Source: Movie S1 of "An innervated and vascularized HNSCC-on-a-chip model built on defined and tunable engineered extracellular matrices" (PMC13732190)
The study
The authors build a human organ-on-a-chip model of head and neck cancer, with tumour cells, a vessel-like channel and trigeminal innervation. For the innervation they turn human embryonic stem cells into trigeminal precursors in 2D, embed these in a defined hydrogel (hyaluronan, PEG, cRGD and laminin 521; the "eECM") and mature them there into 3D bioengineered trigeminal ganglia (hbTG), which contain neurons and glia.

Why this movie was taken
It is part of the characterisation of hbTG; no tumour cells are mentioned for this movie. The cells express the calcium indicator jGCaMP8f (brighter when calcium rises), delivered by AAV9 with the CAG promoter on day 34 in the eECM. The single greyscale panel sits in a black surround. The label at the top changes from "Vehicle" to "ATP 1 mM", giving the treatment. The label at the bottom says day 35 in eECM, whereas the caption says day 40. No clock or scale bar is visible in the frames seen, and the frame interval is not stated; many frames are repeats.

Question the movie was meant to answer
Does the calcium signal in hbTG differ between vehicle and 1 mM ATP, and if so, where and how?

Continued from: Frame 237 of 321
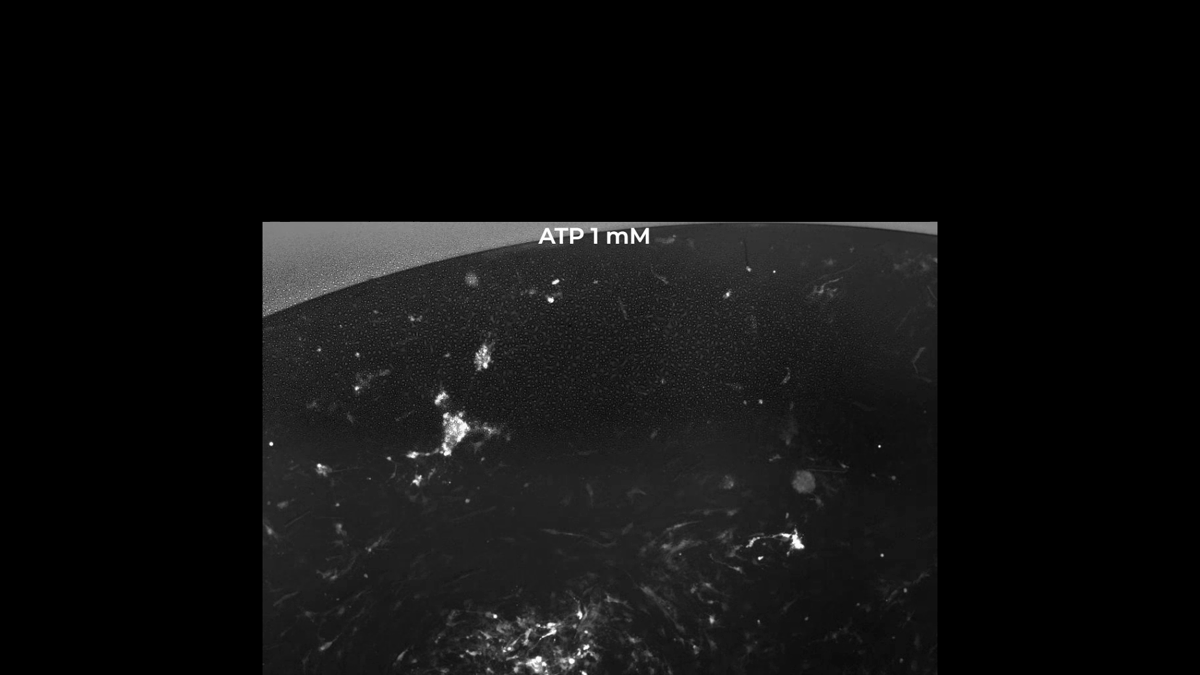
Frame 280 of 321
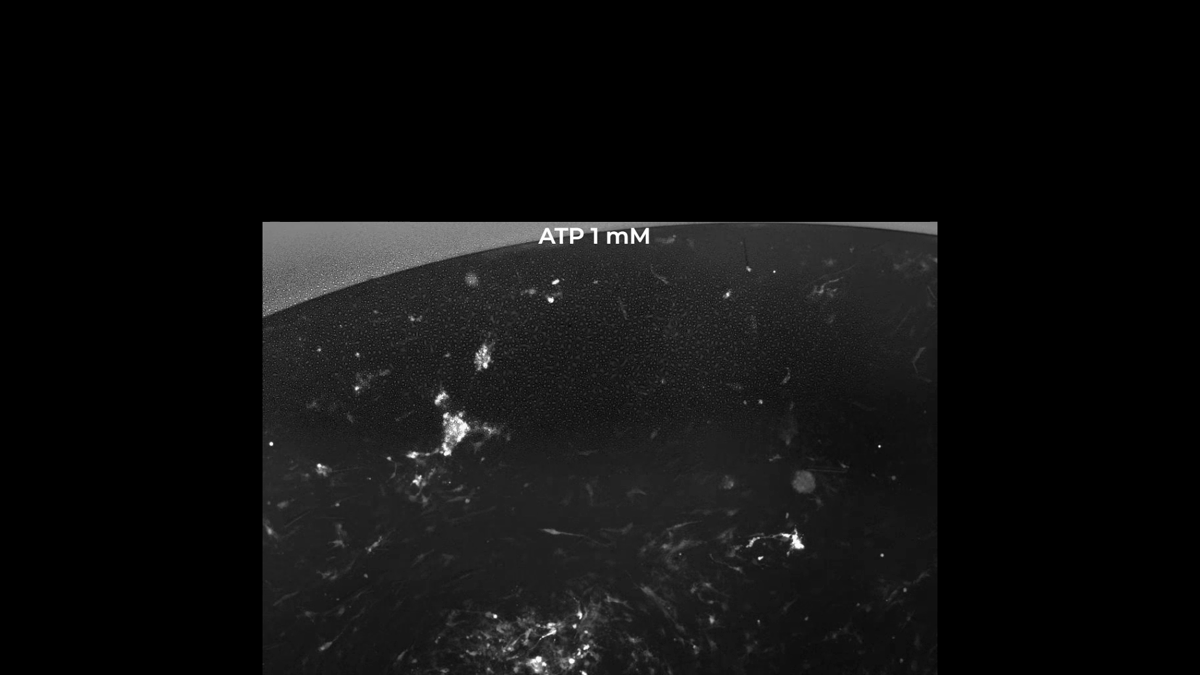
The calcium response to ATP now reaches the tissue beside the large upper left cluster. Spindle cells just below it, barely detectable before, gain jGCaMP8f signal from early in the interval and form a group of short, roughly parallel streaks. The long thin cell in the middle more than triples and levels off at about frame 270, its body and tapering process now standing out, and more spindle cells toward the left margin rise. Meanwhile most of the lower cluster's mesh keeps fading slowly, as does a left-hand cell that had risen earlier, so recovery and recruitment still overlap.

The advance has thus continued upward as well as leftward, making late activation more likely than absent receptors for these cells. This order does not fit ATP simply entering from the visible upper gel margin; delivery from the lower right, differences in cell depth or relay by released ATP could explain it. The gradual rises still resemble P2Y signalling in glia or other non-neuronal cells. The upper cluster's bright core stays steady, but its high baseline could hide a modest response.

The upper tissue is not silent. The small beaded cell under the gel margin now fires so often that its signal no longer returns to baseline between peaks, and a faint cell at the upper right begins a slow rise late in the interval. Repeated sharp transients in a beaded cell could be neuronal, but shape alone cannot show it.

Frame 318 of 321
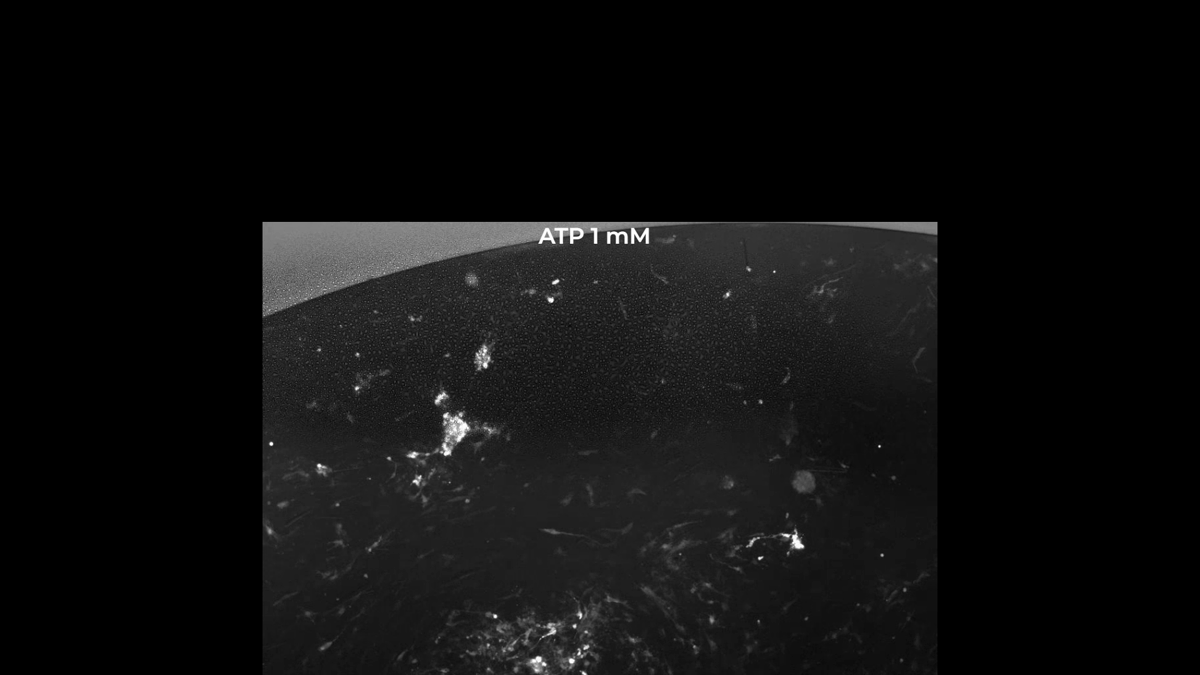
The hbTG ends the movie with its ATP response partly recovered but still recruiting single cells at its upper left edge. More spindle cells at the lower border of the large upper left cluster and toward the left margin rise, while the streaks recruited just before begin to fade. In the middle of the tissue, a spindle cell just right of the long thin cell gains jGCaMP8f signal, making its curved process clearer, and a faint cell above them slowly emerges. The long thin cell has passed its peak, and the lower cluster's mesh keeps fading. Calcium clearance is probably overtaking entry or store release in earlier responders while later cells are still rising.

Compared with the sparse, uncoordinated vehicle activity, ATP is followed by a far broader rise whose onset moves in order from the lower right to the upper left. This fits purinergic signalling, probably with a P2Y component in glia or other non-neuronal cells, but shape alone cannot identify them, and no receptor blocker was shown. The small beaded cell under the upper gel margin keeps firing repeatedly, and the upper middle cell stays brighter than under vehicle. The bright cores of the upper left clusters remain steady and the neurite-bearing cell body is too bright to judge, so a neuronal response is neither shown nor excluded.

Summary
The hbTG combines stem-cell-derived neurons and glia in a hydrogel. jGCaMP8f, driven by the broadly active CAG promoter, reports calcium in both, so shape only hints at identity. Times are frame numbers because no clock is shown; a new image appears about every four frames.

Under vehicle (frames 1–71), dense clusters, round aggregates and the neurite-bearing cell hold steady, while a few isolated cells signal alone, one of them rhythmically about every 13 frames. The label changes to ATP at frame 72.

Cells at the lower right margin respond from about 74. The response then advances as a front: cells right of the large lower cluster and beside the larger aggregate at about 117–140, the cluster's right side from about 134, its left half at about 155–180, the lower left at about 185–200 and spindle cells below the upper left cluster at about 240–270. Each site usually rises and then recovers, so by 318 the lower tissue is fading while single cells still join.

This fits ATP acting on purinergic receptors, probably including P2Y-driven store release, followed by calcium clearance. Receptors and cell types were not tested here.

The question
Yes, the calcium signal differs. Vehicle frames show sparse, uncoordinated changes in single cells. After the ATP label, many more sites become active: over equal stretches, about 15 sites change clearly at the start under vehicle and about 140 at the height of the response (frames 155–241). The rise is ordered in space, starting at the lower right almost with the label and reaching the upper left about 180 frames later. It involves mainly elongated cells of the lower and middle tissue, some cells near the lower cluster's bright centre, part of the smaller aggregate and a process against the neurite-bearing cell.

The cores of the upper left clusters and the neurite-bearing cell body show no clear response, although high baselines could hide one. The bath or sample seems disturbed at about 48–65, before the label change, so the true moment of ATP addition is uncertain. One field, an unknown frame interval, no blocker and no visible washout leave cause, kinetics and neuronal involvement open.

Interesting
1. The response travels as a front from the lower right to the upper left. I am confident of the order, because onset time follows position across many cells; the mechanism is open. ATP spreading through the gel is the simplest reading, and relay by released ATP or gap junctions could add to it, as in astrocyte cultures (PMC5640625). Fluorescent tracer with ATP would map delivery; local ATP uncaging with apyrase, which degrades ATP, or gap-junction blockers would test relay.

2. A small cell with a beaded process under the upper gel margin is silent until about frame 112 and then fires repeated sharp transients, about every 9–13 frames for much of the later movie, and an upper middle cell starts flashing at about 95. Both differ from the slow single rises of the elongated cells. The first could be a neuron, but I am unsure of its identity and of a link to ATP, since both begin ahead of the front. Cell-type-specific indicators, later staining, and P2X3 or P2Y blockers with faster imaging would help.

3. One spindle cell oscillates under vehicle about every 13 frames; after ATP its intervals lengthen to about 17, 21, 30 and 43 frames, and it falls silent after about 198. The pattern is clear, but ATP, its breakdown products or run-down could each explain it. Longer vehicle recordings, then store depletion, calcium-free medium or apyrase, would separate these.

